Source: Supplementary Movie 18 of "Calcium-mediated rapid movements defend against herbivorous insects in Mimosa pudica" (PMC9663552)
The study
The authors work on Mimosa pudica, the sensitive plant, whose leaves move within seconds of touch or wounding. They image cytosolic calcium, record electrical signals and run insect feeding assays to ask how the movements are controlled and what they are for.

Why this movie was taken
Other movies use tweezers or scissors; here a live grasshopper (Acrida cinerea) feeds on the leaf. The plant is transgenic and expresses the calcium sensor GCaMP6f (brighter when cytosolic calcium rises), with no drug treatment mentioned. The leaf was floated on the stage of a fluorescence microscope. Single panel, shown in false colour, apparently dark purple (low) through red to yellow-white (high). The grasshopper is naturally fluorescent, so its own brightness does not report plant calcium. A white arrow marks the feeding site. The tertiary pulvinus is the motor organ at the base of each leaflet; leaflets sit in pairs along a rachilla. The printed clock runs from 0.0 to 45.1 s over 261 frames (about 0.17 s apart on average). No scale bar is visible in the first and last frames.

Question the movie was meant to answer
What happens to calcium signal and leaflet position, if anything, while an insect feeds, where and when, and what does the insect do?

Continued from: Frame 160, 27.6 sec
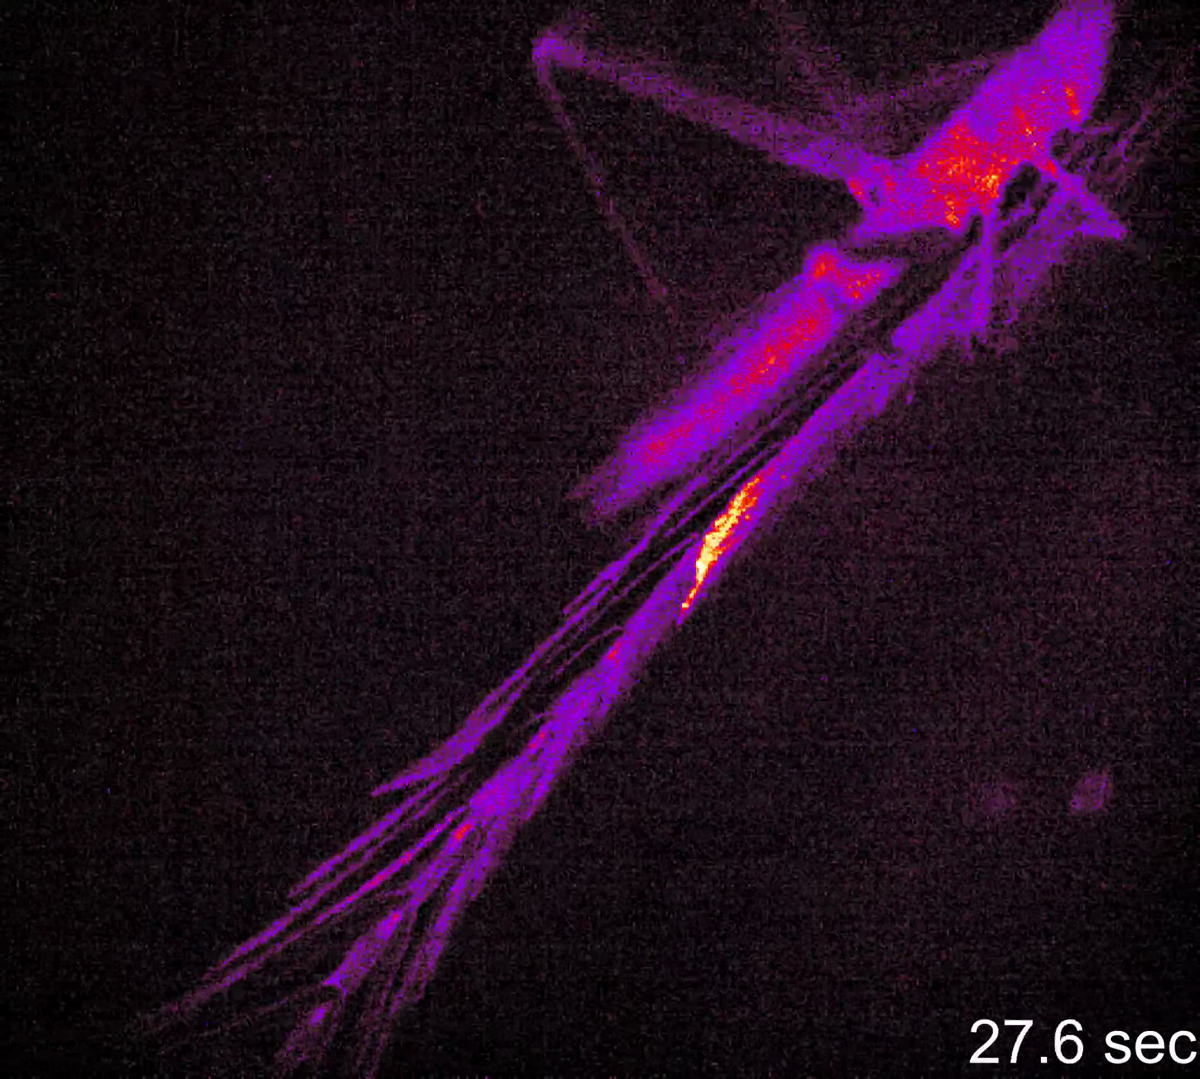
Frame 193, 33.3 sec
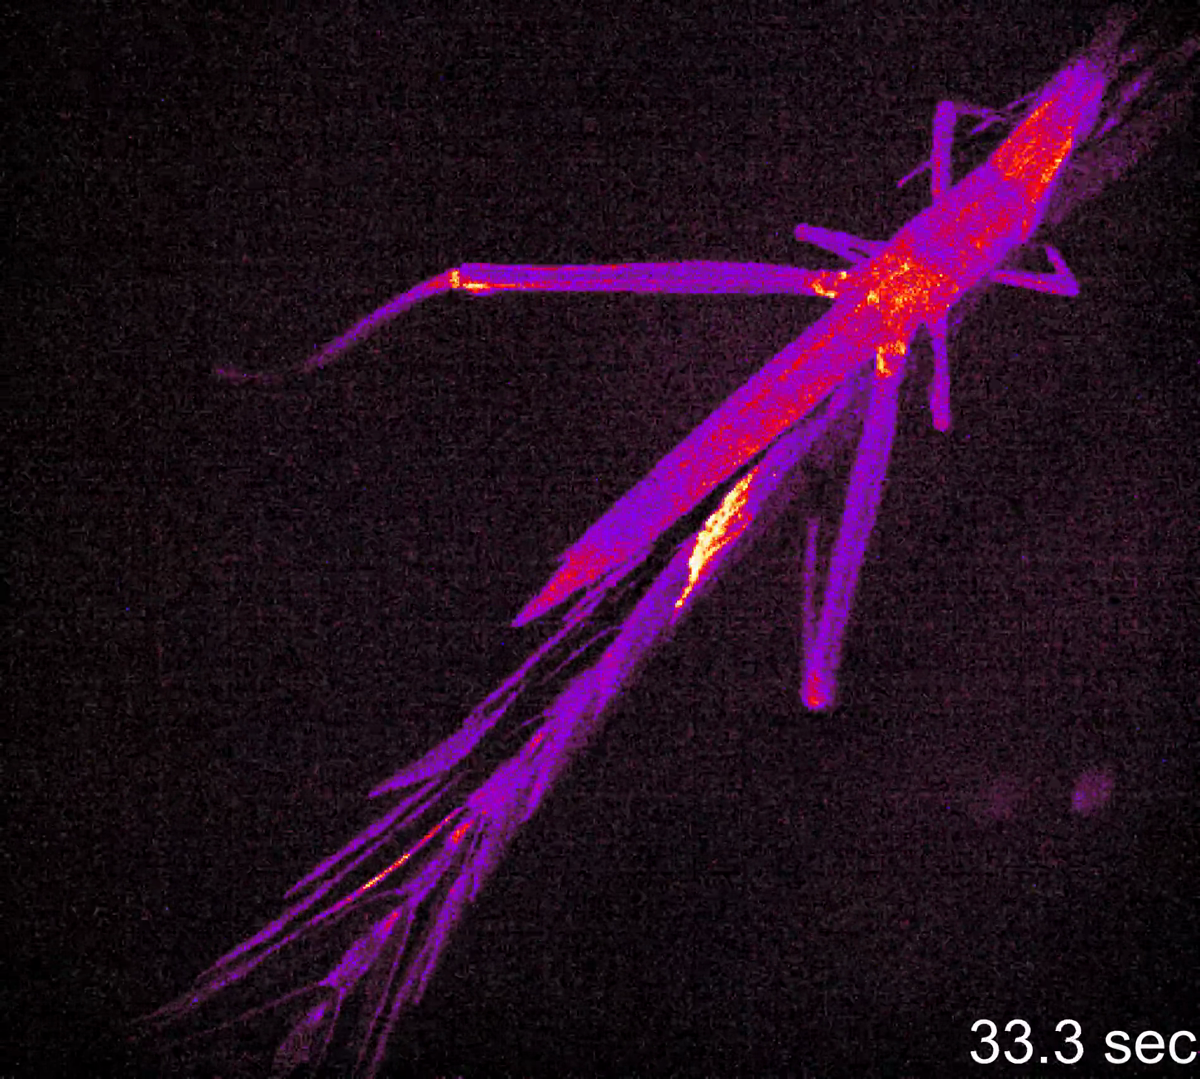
The leaf reaches a closed state along the visible rachilla. The third node's opposite leaflet finishes its swing by about 27.9 s, and no blade is clearly spread afterwards. Closure thus ran toward the rachilla base on both sides, with the feeding side several seconds ahead. One pulvinus at the third node is still intense when the head uncovers it between about 28.9 and 29.6 s, so calcium is high there with its leaflets already folded. Staying shut fits motor cells that have lost turgor; from other work, recovery takes minutes.

GCaMP6f stays intense at the presumed bitten margin, more than 15 s after it was first exposed, and the intense area grows by roughly 40% while in full view. Calcium may be rising in more of the wounded tissue, although slight turning of the blade, leaking sensor or altered tissue fluorescence could contribute. No wave leaves it.

The grasshopper settles along the folded row and backs slightly toward the rachilla tip. It swings one hind leg backward, then the other, between about 31 and 33 s, extending both beyond the narrowed leaf. This probably rebalances it on a poorer foothold; feeding is not evident.

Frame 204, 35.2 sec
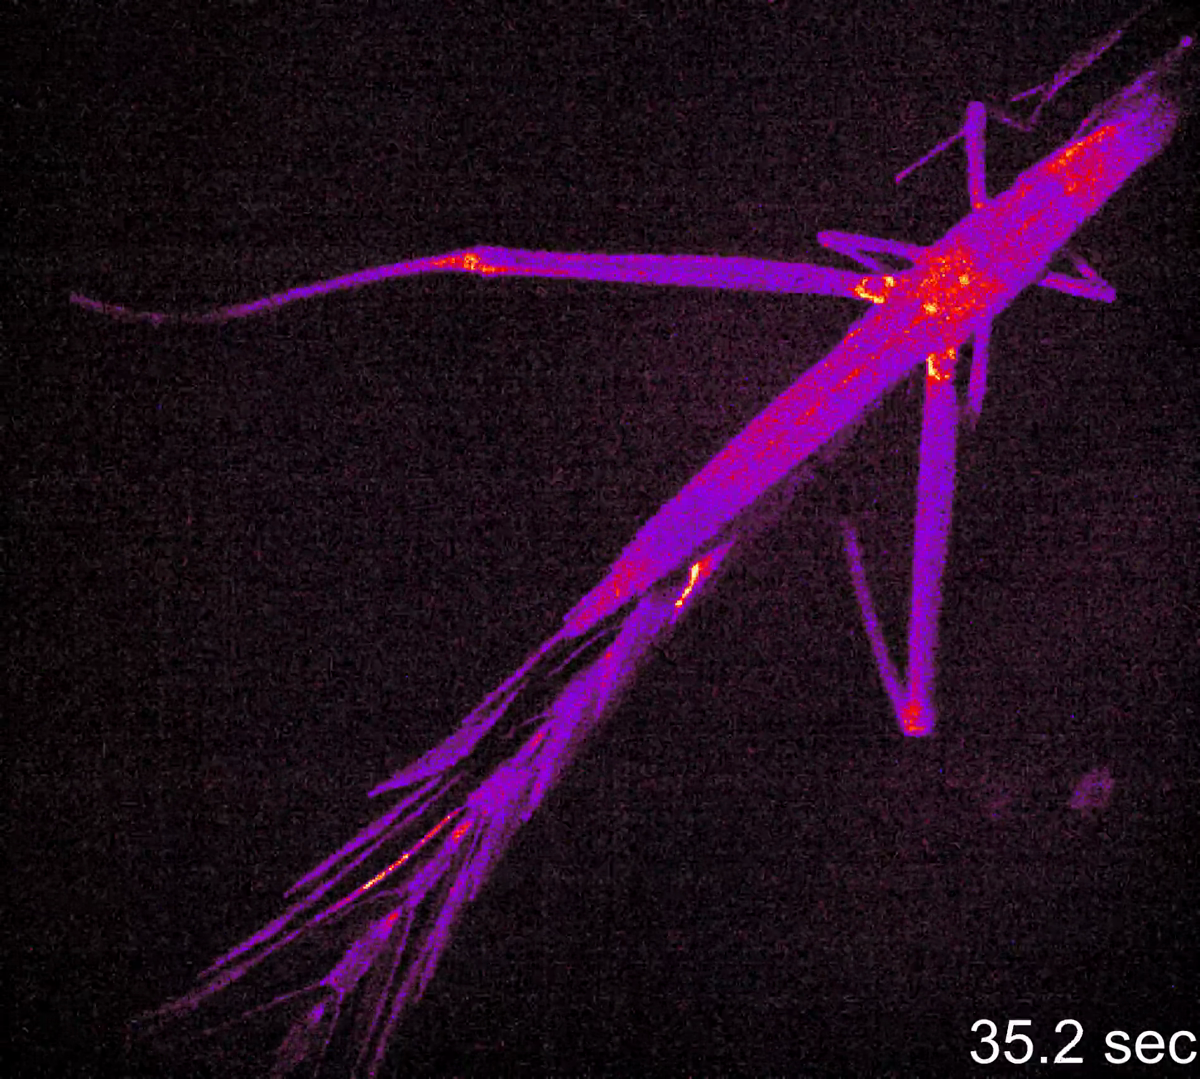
The grasshopper starts moving again toward the base of the rachilla, while the leaf stays closed and shows no new calcium response. The insect nearly holds still until 34.0 s, makes its largest shift by 34.3 s, then creeps forward. One hind leg straightens behind it, its lower segment extending well beyond the leaf, which probably helps balance or push the body. With no spread blade in reach, this looks like leaving rather than feeding, although its mouthparts are not resolved.

The bright area at the presumed bitten margin shrinks abruptly as the abdomen slides over it, so this is mainly cover and not calcium recovery. The part still exposed remains intense at 35.2 s, as expected if wounded cells cannot quickly restore low calcium. The folded blades toward the rachilla tip keep their posture and their thin bright streaks. The insect's shifting weight therefore triggers nothing detectable there, though closed leaflets have little movement left to report.

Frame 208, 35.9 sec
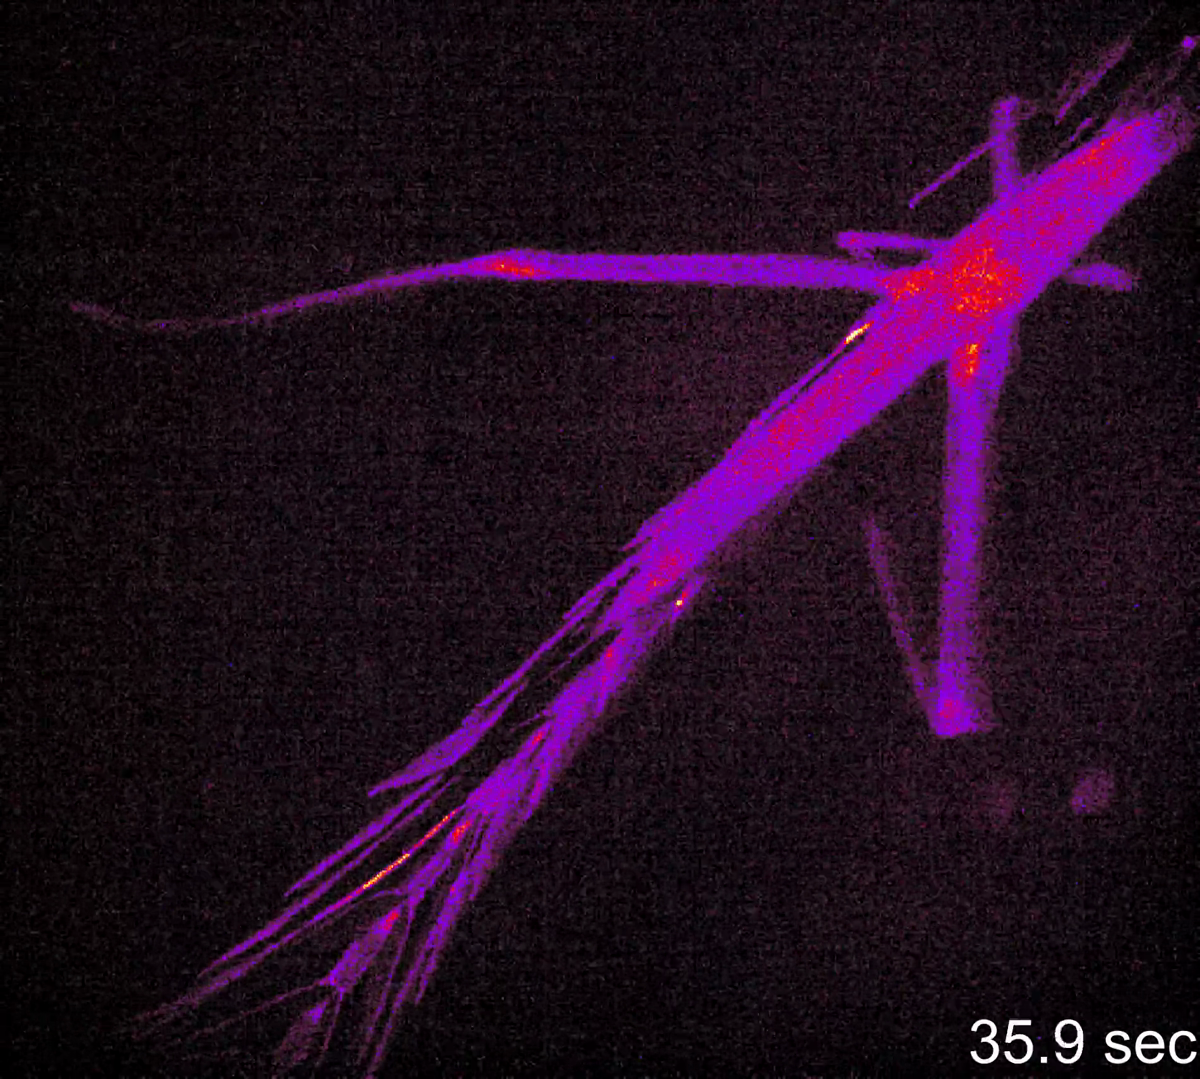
The leaf stays closed, and a bright spot appears on the side of the rachilla opposite the bitten leaflet, probably revealed rather than newly triggered. The grasshopper creeps toward the rachilla base while its abdomen swings across to the feeding side, uncovering the edge of a folded leaflet. The spot emerges beside the body from 35.4 s and is fully exposed by about 35.6 s. It lies off the rachilla and between nodes, so a bright folded edge or a small wounded patch is likelier than a tertiary pulvinus. Its onset cannot be timed.

The bitten margin dwindles to a point as the same swing covers it, so this is not recovery. The insect and its legs blur by 35.9 s while the folded blades toward the rachilla tip stay sharp, which suggests a quicker step or a lift of the body. Those blades do not respond.

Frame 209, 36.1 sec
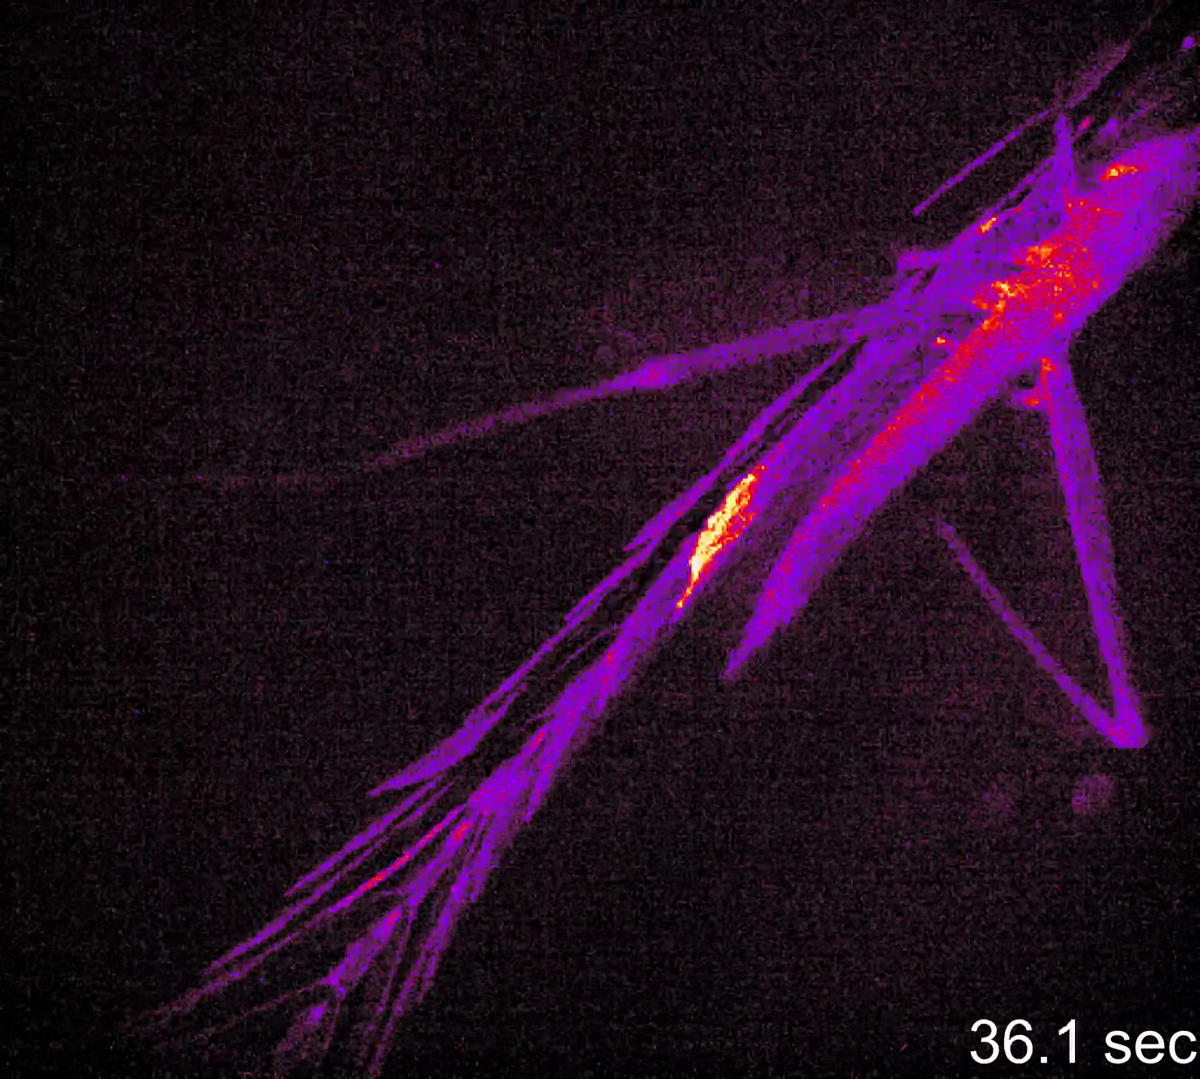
The grasshopper lifts its abdomen clear of the folded leaflets and steps toward the rachilla base, exposing a wound whose signal is still intense. Its body and both hind legs shift together within about 0.2 s, so this is a quick stride off the leaf row, with no sign of feeding. The bitten margin reappears as a long, ragged strip fixed to the leaf, which shows that its dwindling in the last frames was cover. Its strong GCaMP6f signal some 18 s after first exposure suggests that damaged cells cannot restore low calcium, though altered tissue fluorescence could add to it.

The stretch of folded row just exposed is mostly dim, but a small bright spot lies close to the second node that fired. It is probably a tertiary pulvinus still above rest, far smaller than at its peak, so most of the pulvinar signal has faded or is hidden beneath blades. The bright spot seen on the opposite side in the last frames disappears under the hind leg, so its loss is not recovery. The leaflets stay closed.

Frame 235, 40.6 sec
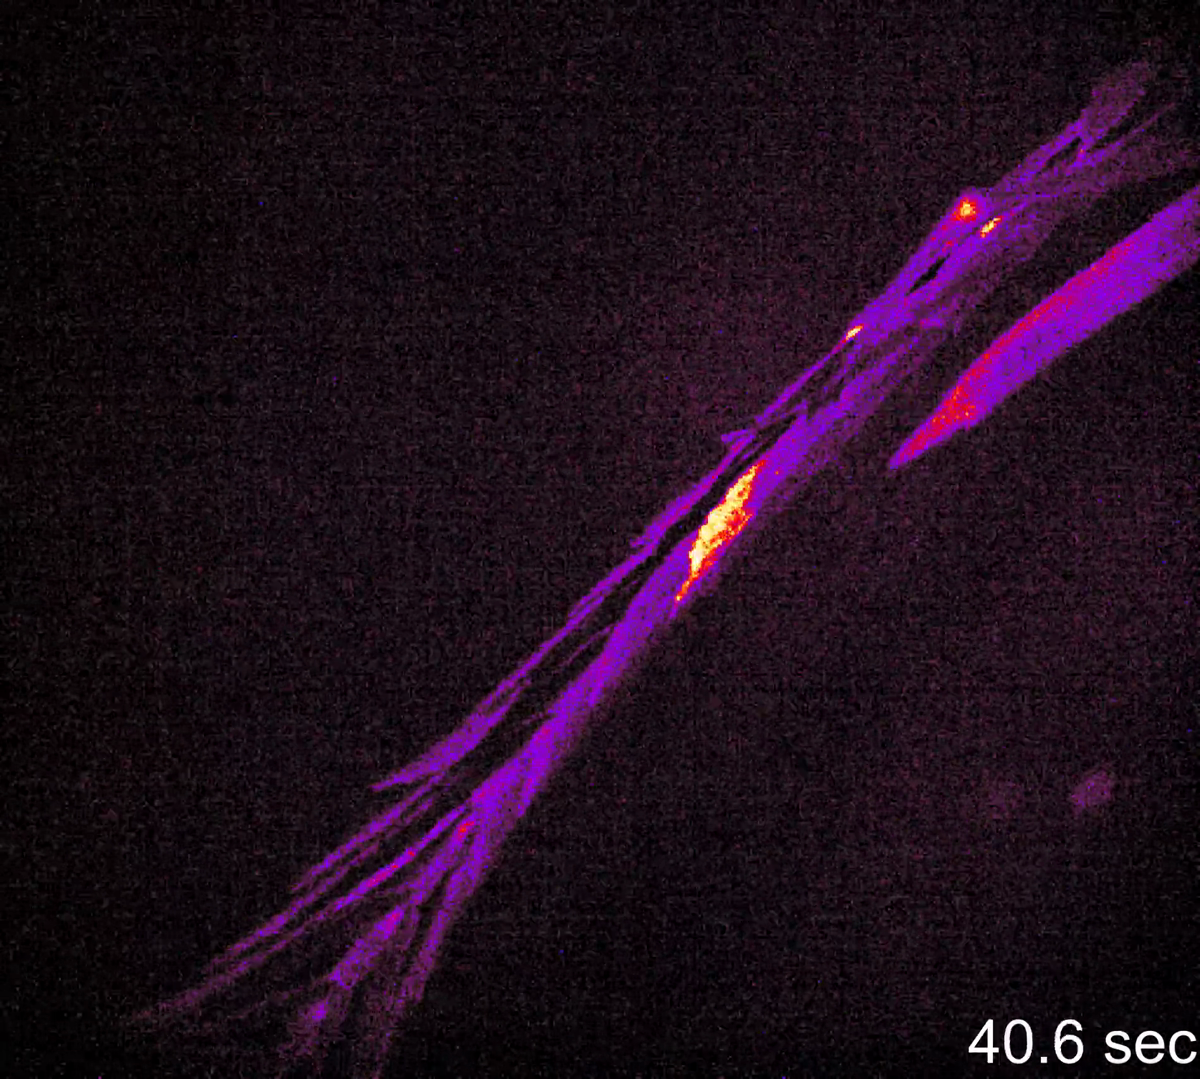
The grasshopper is leaving a leaf that has closed along all of its visible length, and its departure triggers no further response. The insect repositions its hind legs until 37.6 s, pivots its body away from the rachilla axis, then advances in steps with pauses. By 40.6 s its head is out of view and only the abdomen is visible, angled off the leaflet row, so feeding cannot be judged. Closure has left no spread blade here to stand on or bite, which probably favours leaving, though this one visit cannot prove deterrence.

The uncovered row is mostly dim, so calcium at the fired pulvini has probably fallen while the leaflets stay shut: recovering turgor takes longer than clearing calcium. Two small GCaMP6f spots stay fixed to the row. One lies close to the second node that fired and is probably its pulvinus, not fully recovered. The other, off the nodes on the opposite side, reappears as the hind leg lifts, so it had been covered; it may be a bright blade edge or a small wound. A third spot moves with an insect leg. The bitten margin remains intense more than 22 s after first exposure, and no wave leaves it.

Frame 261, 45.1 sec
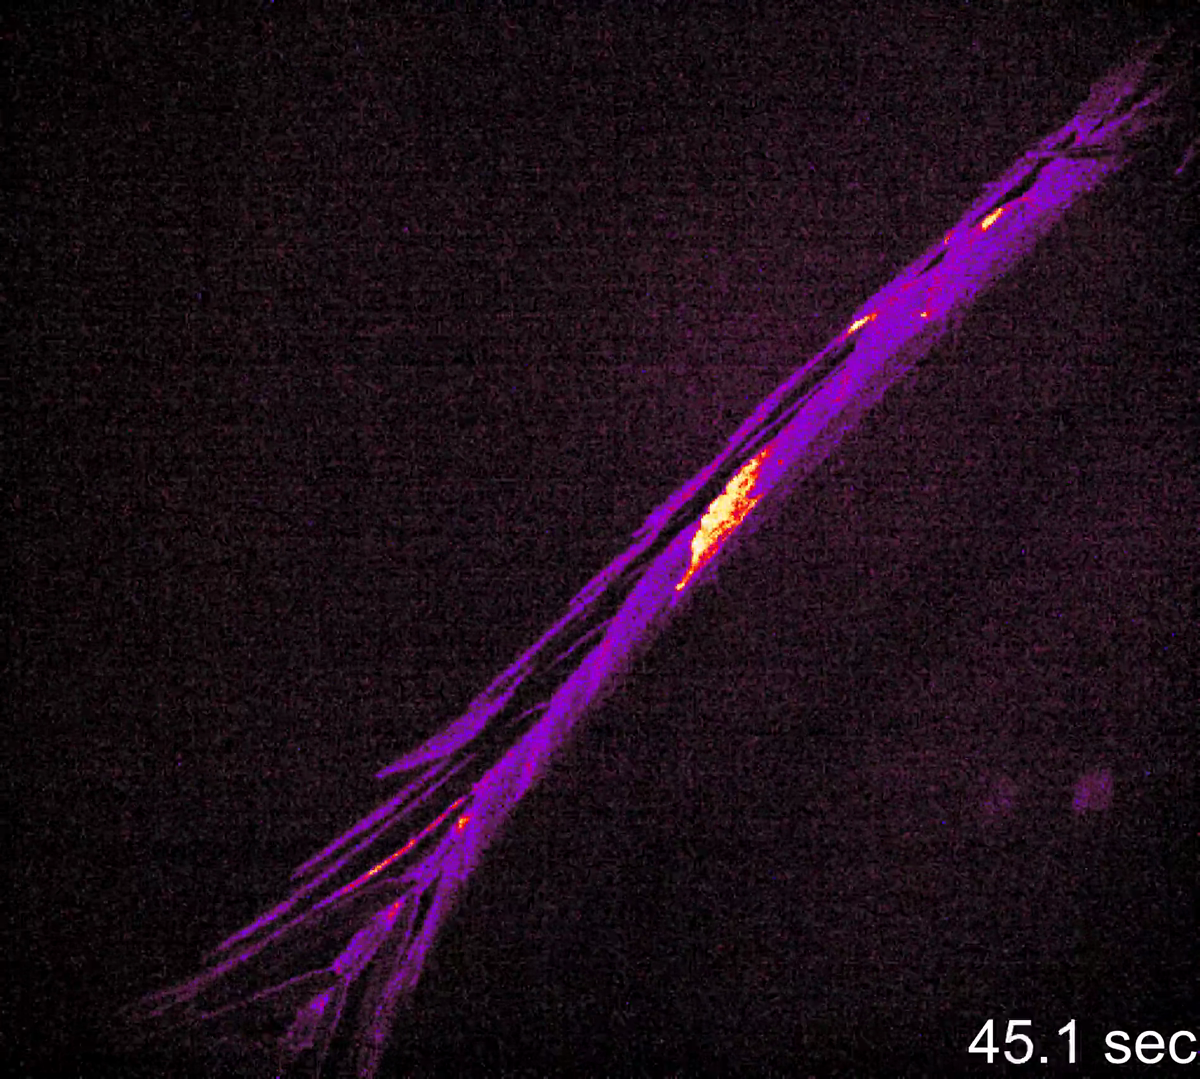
The grasshopper completes its departure, and the leaf it fed on stays closed with no new calcium response. Its abdomen slides out of view by about 42 s while one hind foot keeps hold of the folded row. That leg straightens and lets go by 42.8 s, roughly 26 s after the first pulvinus fired. The streaks on blades toward the rachilla tip sharpen as the load comes off, so refocusing is likelier than calcium.

With the insect gone, two small GCaMP6f spots remain fixed, joined by a fainter third. Two of them, including the faint one, are spaced like the first two nodes that fired, so they are probably pulvini with a little calcium signal left, though blades seen edge-on could look similar. The rest of the row is evenly dim and no leaflet reopens, as expected if turgor recovers over minutes. The presumed bitten margin stays intense about 27 s after first exposure, so the local wound signal outlasts the travelling one. Here closure preceded abandonment; one visit cannot show that it caused it.

